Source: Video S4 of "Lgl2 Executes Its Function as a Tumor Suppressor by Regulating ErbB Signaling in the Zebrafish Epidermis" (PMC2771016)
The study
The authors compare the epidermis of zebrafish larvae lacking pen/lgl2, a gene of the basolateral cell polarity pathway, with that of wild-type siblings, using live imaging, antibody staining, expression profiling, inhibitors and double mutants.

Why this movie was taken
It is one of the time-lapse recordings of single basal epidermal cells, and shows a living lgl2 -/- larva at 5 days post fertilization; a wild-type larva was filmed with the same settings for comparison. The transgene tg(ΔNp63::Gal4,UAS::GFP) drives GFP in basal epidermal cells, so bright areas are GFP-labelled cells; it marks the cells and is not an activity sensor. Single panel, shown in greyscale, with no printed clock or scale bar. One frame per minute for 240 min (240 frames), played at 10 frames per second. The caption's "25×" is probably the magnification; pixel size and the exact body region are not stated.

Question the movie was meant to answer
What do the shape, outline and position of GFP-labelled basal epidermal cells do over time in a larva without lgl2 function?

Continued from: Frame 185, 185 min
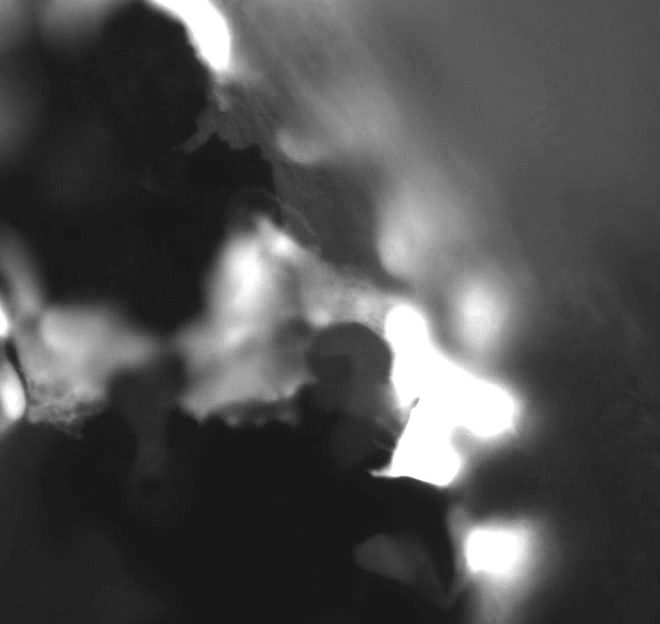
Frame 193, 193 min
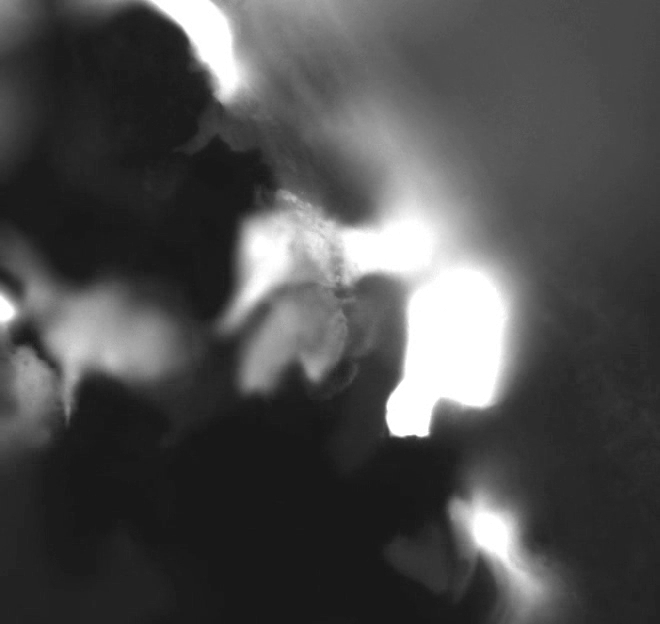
The brightest basal cell and the cell attached behind it gather into one thick block. The slit between them is gone by 186 min. A blurred body beside them, probably the old rounded neighbour, brightens from about 181 min and joins the outer lobe in the mass by 189 min, so the block may hold three overlapping cells and owe part of its bulk to that. The spiky front shrinks to a short foot. As the front draws back it loses the dim bridge to the spindle cell, the gap between them widens, and the spindle cell trails frayed tails. Actomyosin contraction would explain the gathering, although overlap and saturated GFP hide any borders.

The compact cell's dim band refills into a bright arm from about 190 min, probably by thickening. It keeps a pitted, fibrous seam with the upper lacy-region cell, suggesting adhesion there.

The arched cleft between the two lacy-region cells sharpens again from 189 min, favouring two cells. The upper one draws out a tail; the lower forks and sends a thin veil over the rounded profile at 190 min, which curls back into loops by 192 min. Protrusions still fail to last.

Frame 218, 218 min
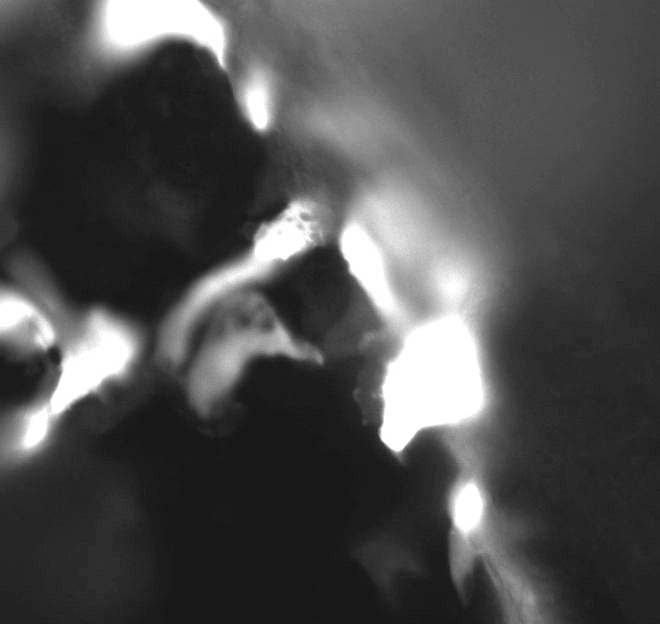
The compact cell and the upper lacy-region cell lose their contact. Their pitted seam is still continuous at 197 min, is reduced to fine points by 201 min and is gone by 210 min. The compact cell's arm then contracts into a smooth rod still joined to the brightest mass, so adhesion probably fails at one border while another holds. Earlier contacts re-formed; this one has not by 218 min.

The upper lacy-region cell stretches into a curved band with a netted head. The lower one spreads, rounds up, then draws a spike toward the brightest cell. Their cleft and separate reshaping make two cells much more likely than one folded cell.

The brightest mass tapers toward its front by 205 min, then shortens into a wedge as its rear draws forward and a ragged fringe appears on its flank. The formerly netted cell compacts and brightens, probably by thickening, and the spindle cell shrinks to a small bright body trailing dim tails. Contraction now dominates several cells, and the mass ends the interval with its front no farther on.

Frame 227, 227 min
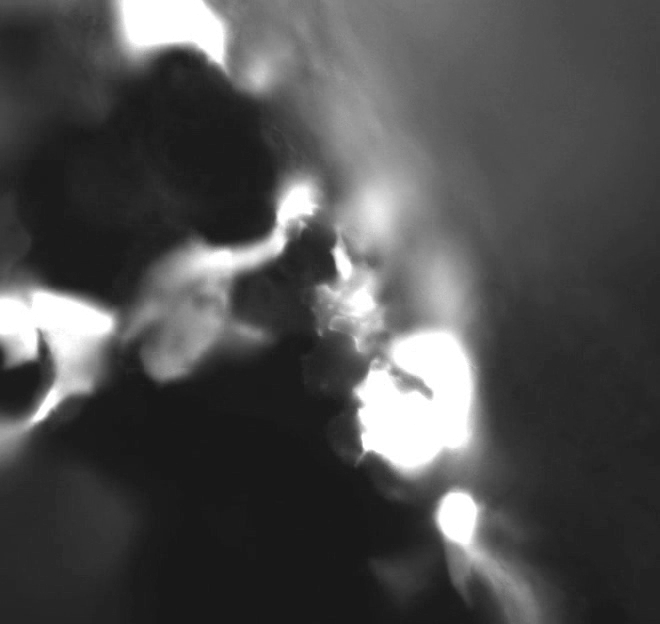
The compact cell switches from contraction back to protrusion and turns toward the brightest mass. Its smooth rod loses its bright link to the mass by about 223 min, so the border I thought was holding also loosens, or thins below detection. From 224 min its near end becomes pitted and throws out loops, and by 227 min it is a ruffled sheet almost touching the mass, while the far end has shrunk to a point. Actin assembly at the near end, with cytoplasm drawn from the far end, would explain this. Its contact with the upper lacy-region cell has not re-formed.

The brightest mass loses its front point by 223 min, leaving two short threads, probably retraction fibres, and rounds up behind a faint flank veil. A dark cleft cuts into it at 227 min, supporting two closely pressed cells, though a fold is possible.

The lower lacy-region cell pulls in its spike and spreads against the upper one, blurring their cleft, while the formerly netted cell broadens and the spindle cell stays small and rounded.

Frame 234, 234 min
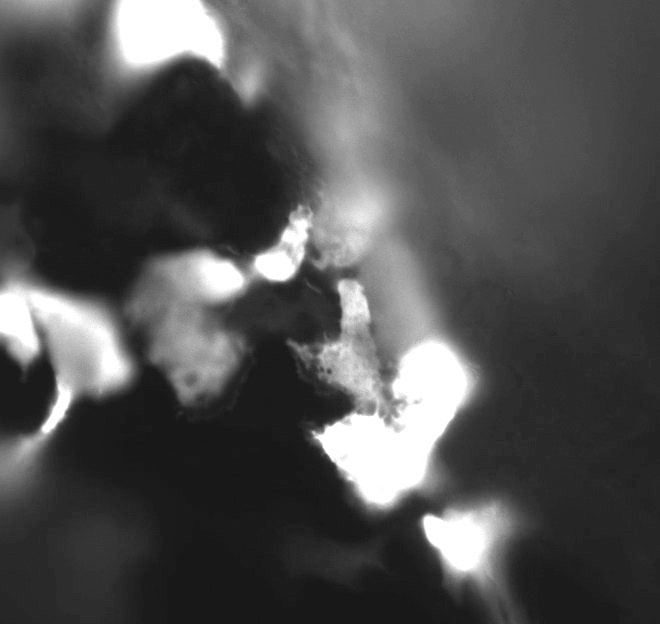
The compact cell completes its turn and re-forms contact with the brightest mass. Its ruffled loops reach the mass by about 229–231 min, then settle into a broad, pitted sheet with a ragged side arm, while cytoplasm refills its pointed far end into a blunt column. Fine strands cross the border by 234 min, suggesting new adhesion, though overlap is possible.

The cleft in the mass opens into a notch spanned by threads, but the two lobes stay broadly joined along the far side, so two cells versus a fold remains unsettled. The mass also spreads a thin, rimmed lamella from its flank at 228–229 min. This breaks into a fringe by 232 min, and bright cytoplasm then fills its base into a pointed corner, so this protrusion is partly consolidated. The mass shifts toward the spindle cell, which moves the same way, so part of that shift is shared.

The upper lacy-region cell's band thins to a faint neck between two bright bodies by 234 min, either by cytoplasm draining both ways or because it was two cells. The lower one withdraws its spike and spreads a faint veil.

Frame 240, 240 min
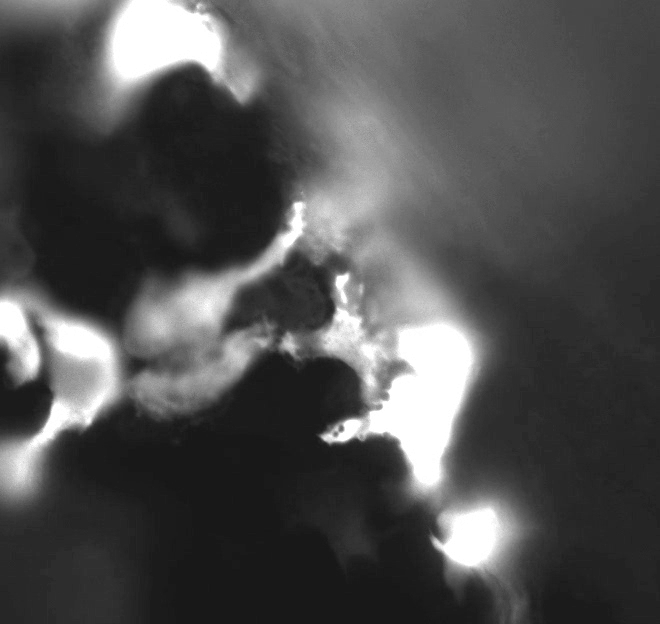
The basal cells end the movie still swapping shapes and contacts. The upper lacy-region cell refills its faint neck by 235 min, and by 240 min its two bodies form one smooth, tapering arm; this favours cytoplasm draining within one cell over my two-cell alternative. A cleft reopens from 236 min between it and the lower cell, which lengthens until its end meets the compact cell's ragged side arm at 239–240 min, perhaps a new adhesion. Smooth, rounded dark profiles on either side of that arm suggest unlabelled cells shaping the labelled borders.

The compact cell keeps its strands to the brightest mass while its column thins to a loop. The mass's flank corner, which I called partly consolidated, narrows to a spike by 237 min and a thin, holed remnant by 240 min, as its front tapers toward the spindle cell.

Over four hours, these lgl2-deficient cells protrude, contract and exchange contacts, and the brightest one crawls about one and a half starting lengths past its flanking neighbours by 139 min, then gains little more. Weak anchorage would fit both the motility and the failed protrusions, but this movie cannot test it.

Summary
Basal keratinocytes normally form a flat sheet held by cadherin junctions and hemidesmosomes; pen/lgl2 mutants lack hemidesmosomes and deliver integrin α6 poorly (PMC6503998). In this lgl2-deficient larva, labelled cells kept changing shape and contacts for four hours. The brightest cell went from compact and angular (0 min) to a stretched column with a pitted lamella (40 min). It then shuttled cytoplasm between its ends (68–105 min), extended its front (113–123 min), retrieved its rear into a wedge (139 min), and merged visually with the cell behind and probably the rounded neighbour (by 189 min). Other cells spread, contracted, parted and touched again: the compact cell and upper lacy-region cell separated by 210 min, while the compact cell re-contacted the mass by 234 min. Actin-driven protrusion, actomyosin contraction and weak anchorage probably explain this, but none was measured.

The brightest cell also migrated. By 139 min its centre had moved about 1.6 starting lengths, and between 30 and 139 min its rear moved about 1.4 lengths relative to the border of its flanking neighbours. A faint body elsewhere in the field was back at its starting place at 139 min, so tissue drift does not explain this. The cell behind appears to follow.

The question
Without lgl2, labelled basal cells do not keep a stable polygonal shape or outline. They stretch, round up, and repeatedly make and withdraw lamellae, ruffles and threads (0, 40, 83, 139 and 240 min). They also change position: the brightest cell crawls past its neighbours until about 139 min, then makes little net advance to 240 min. No cell clearly becomes isolated from all the others.

In the wild-type recording of the same length, three bright cells stayed polygonal and moved no more than about 0.15 of a cell length. That contrast links the behaviour to loss of lgl2, though it compares single larvae with unmatched, unstated body regions. Refocusing, overlap and saturated GFP obscure identities and borders, especially after 185 min, and the movie cannot establish weak adhesion or a change of cell fate.

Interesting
1. Protrusions and cell mass repeatedly reverse direction (68–90 min), yet the rear ratchets forward from about 45 to 139 min. The cell may crawl by stretching and retrieving its rear, with most protrusions failing because polarity is unstable or adhesions do not mature. The reversals and net advance are clear, their cause uncertain. Imaging F-actin, myosin and integrin adhesions, with Rac or myosin inhibition, in mutants and siblings would separate these.

2. A round GFP-excluding spot in the cell behind the brightest one forms where a marginal loop closes (about 87 min), survives flattening and contraction, and is lost at the free margin (about 171 min). I am moderately confident that it is a vacuole, perhaps from macropinocytosis; osmotic stress is an alternative. Dextran uptake, a membrane marker and z-stacks could test this.

3. Smooth, rounded dark profiles indent labelled borders (185, 240 min). They may be unlabelled, rounded cells, which would mean neighbours shape these outlines; fluid spaces are an alternative. My confidence is low. A ubiquitous membrane label would identify them, and mosaic transplants would show whether wild-type neighbours restrain mutant cells.

